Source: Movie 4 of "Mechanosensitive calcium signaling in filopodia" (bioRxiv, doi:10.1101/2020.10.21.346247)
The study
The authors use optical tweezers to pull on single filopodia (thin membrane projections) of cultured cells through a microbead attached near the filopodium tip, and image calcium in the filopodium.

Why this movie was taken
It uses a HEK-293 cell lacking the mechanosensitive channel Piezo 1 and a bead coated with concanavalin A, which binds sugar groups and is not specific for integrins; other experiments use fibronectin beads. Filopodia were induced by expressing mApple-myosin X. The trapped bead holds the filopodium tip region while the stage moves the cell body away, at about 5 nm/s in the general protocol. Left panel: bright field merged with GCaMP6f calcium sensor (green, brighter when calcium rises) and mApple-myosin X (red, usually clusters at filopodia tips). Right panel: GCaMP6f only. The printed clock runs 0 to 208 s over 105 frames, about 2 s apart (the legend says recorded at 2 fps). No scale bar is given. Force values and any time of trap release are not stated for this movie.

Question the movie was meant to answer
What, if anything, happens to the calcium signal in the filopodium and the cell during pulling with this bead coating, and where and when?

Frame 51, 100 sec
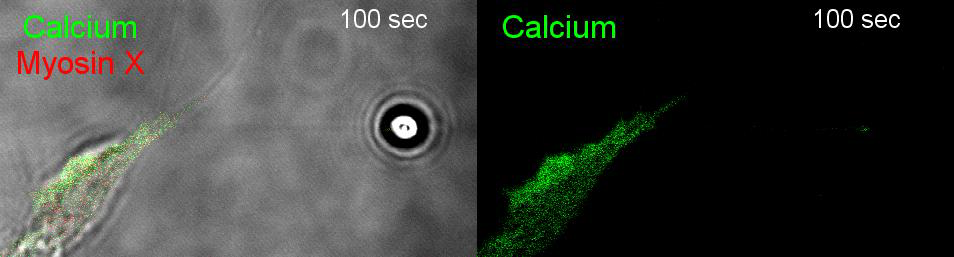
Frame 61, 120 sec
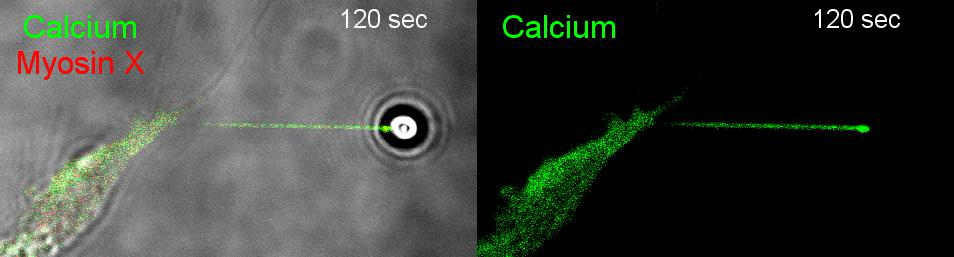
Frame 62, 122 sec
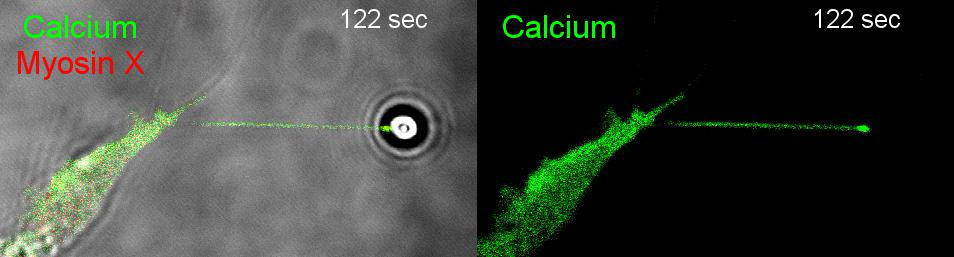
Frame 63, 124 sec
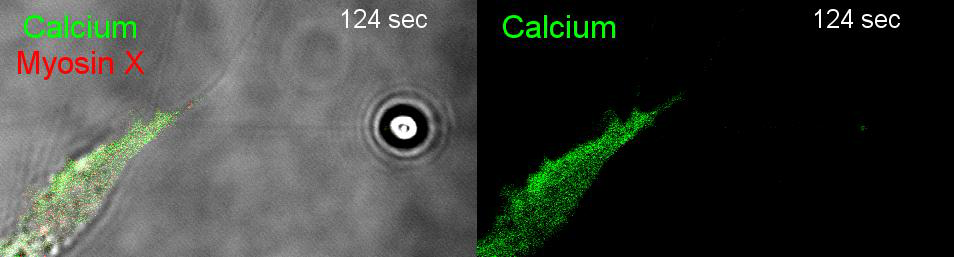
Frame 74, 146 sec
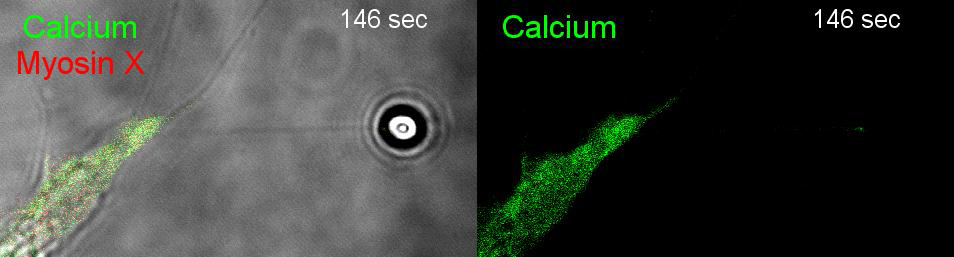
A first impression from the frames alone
One filopodial calcium pulse moves inward and coincides with a graded rise in the cell process. Seen: at 118 s GCaMP6f is steeply tip-high, at 120 s nearly level, and at 122 s the shaft is brightest near the cell while the tip spot stays bright. In the 120-122 s step the process brightens, most at its end and in the free filopodium, then declines over several seconds. Earlier notes put the rise at about 40% overall, about 70% at the end and 25% at the rear. No other event is matched in the process. Inference: a pulse starting near the bead may, when large enough, trigger entry or release at the filopodium base. The filopodium's tiny volume makes simple spill-over an unlikely source for the whole rise. A cell-side rise feeding the inner shaft, or chance coincidence, remains possible because there is only one event and sampling is 2 s.

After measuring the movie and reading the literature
Filopodium calcium pulse coincides with cell brightening
In this one cell, 1 of 10 calcium pulses near the bead ran the whole length of the thin projection, and in the same 2-second step the cell itself briefly brightened; the authors already describe such spreading and show it more clearly in other movies.

The missing test comes first: Movie 4 holds one event at 2 s steps and no manipulation, so it cannot show that the filopodium triggered the cell.

What is seen is sound. The bead-held filopodium fires ten bead-side pulses, and only one, at 118-122 s, fills the shaft to its base. At 118 s the shaft is about four times brighter on the tip side than on the cell side; at 122 s it is slightly brighter near the cell; at 124 s it is dark. In the 120-122 s step the process makes the largest jump of the movie in all four regions, x1.68 at the end and x1.3-1.4 behind. Unpulled filopodia brighten too. Most of it is gone within 2-4 s. The other nine pulses, with inner-shaft signal at most 9.6 against 32, have no step above noise. Bright field is steady, the outer shaft dims as the process brightens, and the red rise is mostly crosstalk. The grade is real in the front half and flat behind, and rises of 6-15% are already present at 120 s.

Other movies make a filopodium-first order likely. In 5B at 0.5 s steps the pulled shaft rises first, then the basal junction, the cortex, the next filopodium and a distant lobe, over about 4 s; Movie 8 runs the same way more slowly. That is 2 of 4 other cells. Movie 2B shows a cell rise of only about 2%, and Movie 6 is unclear in my measurement. I put this reading at about 70% for Movie 4.

A simple threshold at the base is tempting but was weakened: later in 5B the junction was at least as bright as at ignition while the cortex stayed at 1.15 or below. A refractory period could explain it, untested. Amplification by channel entry or stores is inferred. Fig 3C, with stores depleted, still shows a late base and cell-side signal, favouring entry in that cell.

The authors already report the phenomenon: inward propagation as a general trend, and strong cortical or whole-cell elevation in 4 of 11 experiments against 1 of 11 without stretch. Figures 6B and S2C agree with it. They do not mention this event in Movie 4. Related growth-cone and cancer-cell filopodia papers cover local or tip entry without pulling.

So this is a fainter instance of a described effect. Scoring every pulse in the raw 2 fps recordings by base signal and time since the last cell response would test the remaining idea.

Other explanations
1. Cell-side or whole-cell rise that also fed the inner shaft: about 16%. For: 6-15% process rises at 120 s, flat grade in the rear half, thin parts brightest (surface-to-volume effect). Against: shaft already tip-high at 118 s; in 5B and 8 the shaft leads by seconds.
2. Chance coincidence with a spontaneous cell event: about 9%. For: single event; 9 of 10 pulses have no match. Against: the paper gives under 10% (1 of 11 cells) without stretch, and the event falls on the strongest inner-shaft frame.
3. Simple spill-over as sole source: about 3%. The per-pixel rise covers the whole visible process and is as large as the shaft signal; the volume argument is inference.
4. Focus, lamp, display or compression jump: about 2%. Bright field steady, outer shaft falls, red near crosstalk slope.

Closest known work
Nearest: source preprint 10.1101/2020.10.21.346247 (opened, passages and all figures): same cell line and bead coating, and the same filopodium-to-cell spread is stated and counted. Left as new: only that Movie 4 contains one fainter case, and a per-pulse count (1 of 10).
PMC3907062 (opened in passages): Xenopus growth-cone filopodia; entries start mostly at the tip and can be independent of growth-cone transients. Differs: neurons, store-operated entry, no pulling.
PMC5146291 (opened in passages): L-type channel calcium entry at tips of myosin X filopodia in cancer cells. Differs: no pulling, no filopodium-to-cell spread in the passages read.
PMC5960674 (not opened, abstract): optical-trap forces on neuroblastoma membrane evoke calcium transients; not filopodia.
PMC11649242 (not opened, abstract): spatial threshold for whole-cell calcium surge in astrocytes; analogy only.

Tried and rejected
Focus or lamp jump: rejected. The first reader's refuter, an equal rise in a calcium-insensitive channel, looked partly met (red excess +43% at the end) until crosstalk was calibrated on the shaft. Cell-first order at 120 s: neither shown nor excluded. Smooth grade to the rear: not upheld. Plain base-signal threshold: weakened by later 5B frames. Scoring Movie 5A pulse by pulse was tried, but 4 s steps and cell movement made the cell trace unusable. The first crosstalk script failed and was rerun. Not possible here: faster line scans, the raw 2 fps data of Movie 4, blocking experiments. Six searches did not bring up a published version of the preprint.

